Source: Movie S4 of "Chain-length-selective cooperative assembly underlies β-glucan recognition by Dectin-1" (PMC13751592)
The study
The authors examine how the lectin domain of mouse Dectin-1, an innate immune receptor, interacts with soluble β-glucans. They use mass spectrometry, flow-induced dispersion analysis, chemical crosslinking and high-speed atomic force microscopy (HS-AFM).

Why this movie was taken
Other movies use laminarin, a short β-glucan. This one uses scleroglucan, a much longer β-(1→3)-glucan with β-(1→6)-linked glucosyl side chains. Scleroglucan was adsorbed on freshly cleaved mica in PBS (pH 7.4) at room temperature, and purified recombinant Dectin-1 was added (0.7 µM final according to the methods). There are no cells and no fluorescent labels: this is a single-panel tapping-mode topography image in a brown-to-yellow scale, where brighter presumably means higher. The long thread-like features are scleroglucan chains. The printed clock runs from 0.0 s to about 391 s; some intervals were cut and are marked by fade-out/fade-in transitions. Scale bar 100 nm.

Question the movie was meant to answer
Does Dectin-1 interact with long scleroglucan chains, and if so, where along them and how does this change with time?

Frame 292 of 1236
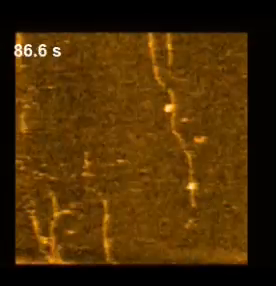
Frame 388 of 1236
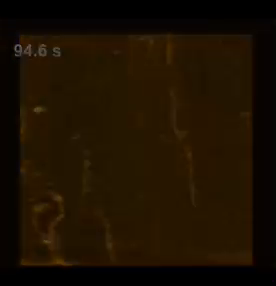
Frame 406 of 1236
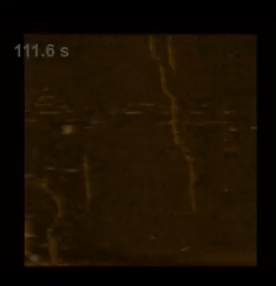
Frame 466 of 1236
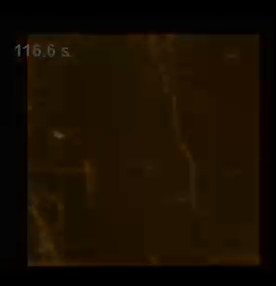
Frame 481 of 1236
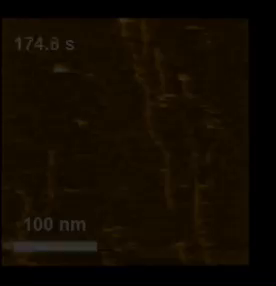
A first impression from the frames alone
A near-end site is revisited across separate periods on a straight, well-held segment. Frames: a bump appears here at 84.6-86.6 s, near 114 s, at 243-244 s, around 370.6-373.4 s and at 390.8-391.2 s, separated by bare views. This part is straight and rarely gaps, so flapping explains it less well than other sites. Established: NMR on shorter glucans favours mid-chain over end recognition (PMC7915573). Inference: a persistent local feature, such as fraying just inside the end or a side-chain difference, could draw repeated binding.

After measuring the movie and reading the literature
Immune receptor revisits one patch on sugar chain
On one long fungal sugar chain, bumps that are probably the immune receptor Dectin-1 land repeatedly on the same roughly 10-nanometre patch about 24 nanometres from the chain's visible end, but other patches further in are used as much, and we cannot tell whether the chain itself or the surface beneath it marks the spot.

Dectin-1 is an immune receptor for fungal beta-glucan. The source paper shows it gathering in patches on long scleroglucan chains and credits cooperation between neighbouring receptors. The first reader noticed one place near a chain's end lighting up, going bare and lighting up again.

What could not be tested comes first. There is one usable chain end. No chain-only movie or competition experiment is available. The one other movie with long chains, S5, did not confirm reuse of fixed sites: visits on its bare segment were no more concentrated than chance (7 of 22 in the best window, p=0.16), while a track beside the chain was (9 of 14, p=0.0003).

Within this movie the revisits are real. I straightened the chain and measured each frame from its end. Compact bumps, two to four times the chain's height and matching a long-lived particle on the same chain, appear 18-29 nm from the end, with bare frames between. In the last 67 nm, 12 of 21 strong visits fall in one 10-nm window (p=0.0002; 12 of 23, p=0.002, in a repeat run), and none of nine off-chain tracks is concentrated. A window fixed from the earliest visits captures 8 of 18 later ones where 3.2 are expected (p=0.008), or 10 of 23 when each position is scaled by its own variance (p=0.004).

Other measurements speak against a strong reading. The all-period test with variance scaling gives only p=0.043. Total visits on the chain strip do not exceed those off-chain. One later period, 174-183 s, has no visit here.

The end itself is probably not the cause. Sites just as busy lie about 63, 87 and 133 nm in, and the last 15 nm has about three visits. This agrees with reported NMR on much shorter glucans, where the middle is recognised.

My inference is a lasting local preference on this chain: the site was revisited after bare runs of up to about 10 s of continuous imaging, which neighbour cooperation explains poorly. Whether the glucan or the mica beneath it holds that preference is untested; the chain never moves relative to the surface. The site is 13% taller than its flanks before any bump is seen there, but similar rises elsewhere attract little binding. That the bumps are Dectin-1 is also inferred, as nothing is labelled.

The paper already reports non-random clustering but argues against intrinsic chain heterogeneity, and Fig. S4 does not keep position. Fig. 9 could not be opened. Only the time-resolved return to one position is left as new; I found it nowhere in print. A deciding test needs many ends, uncut scans, bare-chain controls and a second surface.

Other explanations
1. Mica spot or local exposure of the chain (about 35%, part of the 60%-plus family of local features): the chain does not move relative to mica, so the two cannot be separated; fixed off-chain recurrence in S5 makes it credible. Against: none of nine S4 off-chain tracks concentrates.
2. Cooperative recruitment alone, as the paper proposes (about 15%): explains patches and stays beside neighbours; less well return to a bare site. Cut intervals hide possible occupancy.
3. Flapping or a raised loop (about 10%): segment is straight and bumps compact; local variance is only 0.9-1.3 times average.
4. Passing-protein streaks, threshold bias or chance on one chain (about 15%): total counts match off-chain tracks and one all-period test is only p=0.043; held-out tests at p=0.004-0.008 argue against.
5. End-specific recognition or fraying (about 5-10%): one end, last 15 nm avoided, internal sites equal.
Tip-assisted unbinding may shorten stays but should not set position.

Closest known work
Nearest: PMC13751592 (source, opened): same movie, non-random clustering already reported. What is left as new is the return to the same position over time on one chain, measured from its end.
PMC7915573 (opened at passages): reports STD-NMR that Dectin-1 recognises the middle and not the ends of glucans of 6-25 sugars. Agrees with few visits in the last 15 nm; differs in scale and has no long-chain sites.
PMC7496922 (opened at passages): HS-AFM tips disrupt binding on DNA origami; a caveat on dwell.
PMC5638905 (abstract only): LPMO prefers particular surfaces of crystalline cellulose by real-time AFM; similar idea, different enzyme and substrate.
PMC8390518, PMC8010709 (abstracts only): single-molecule cellulase binding; no fixed sites on one chain in the abstracts.
Searches 30-32 and 36-38 found no report of reused Dectin-1 sites on one beta-glucan chain; the search covers open papers' titles and abstracts only.

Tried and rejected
S5 as a replicate: I first read its bare segment as showing two reused sites. The proper test does not support this: 22 visits, best 4-nm window 7, p=0.16; longer visits 4 of 12, p=0.57 and 3 of 9, p=0.80; an off-chain track gave 9 of 14, p=0.0003. Withdrawn. 
Loose 2D detector: 5,974 visits, noise-dominated, strips 29, 30 and 35, no near-end excess. 
Static height as predictor of binding: rejected. 
Gaps of 'over a minute': withdrawn, because they span cut intervals; about 10 s is the longest imaged bare run between visits. 
Frame 574 dropped as a scan-line glitch. A roughly 21-nm spacing of static rises (22, 42, 64, 104, 121 nm) was noticed but not tested for scan-line origin. Other ends were too mobile or left the field. The 80-97 nm site lies near a second chain and was not resolved from it.

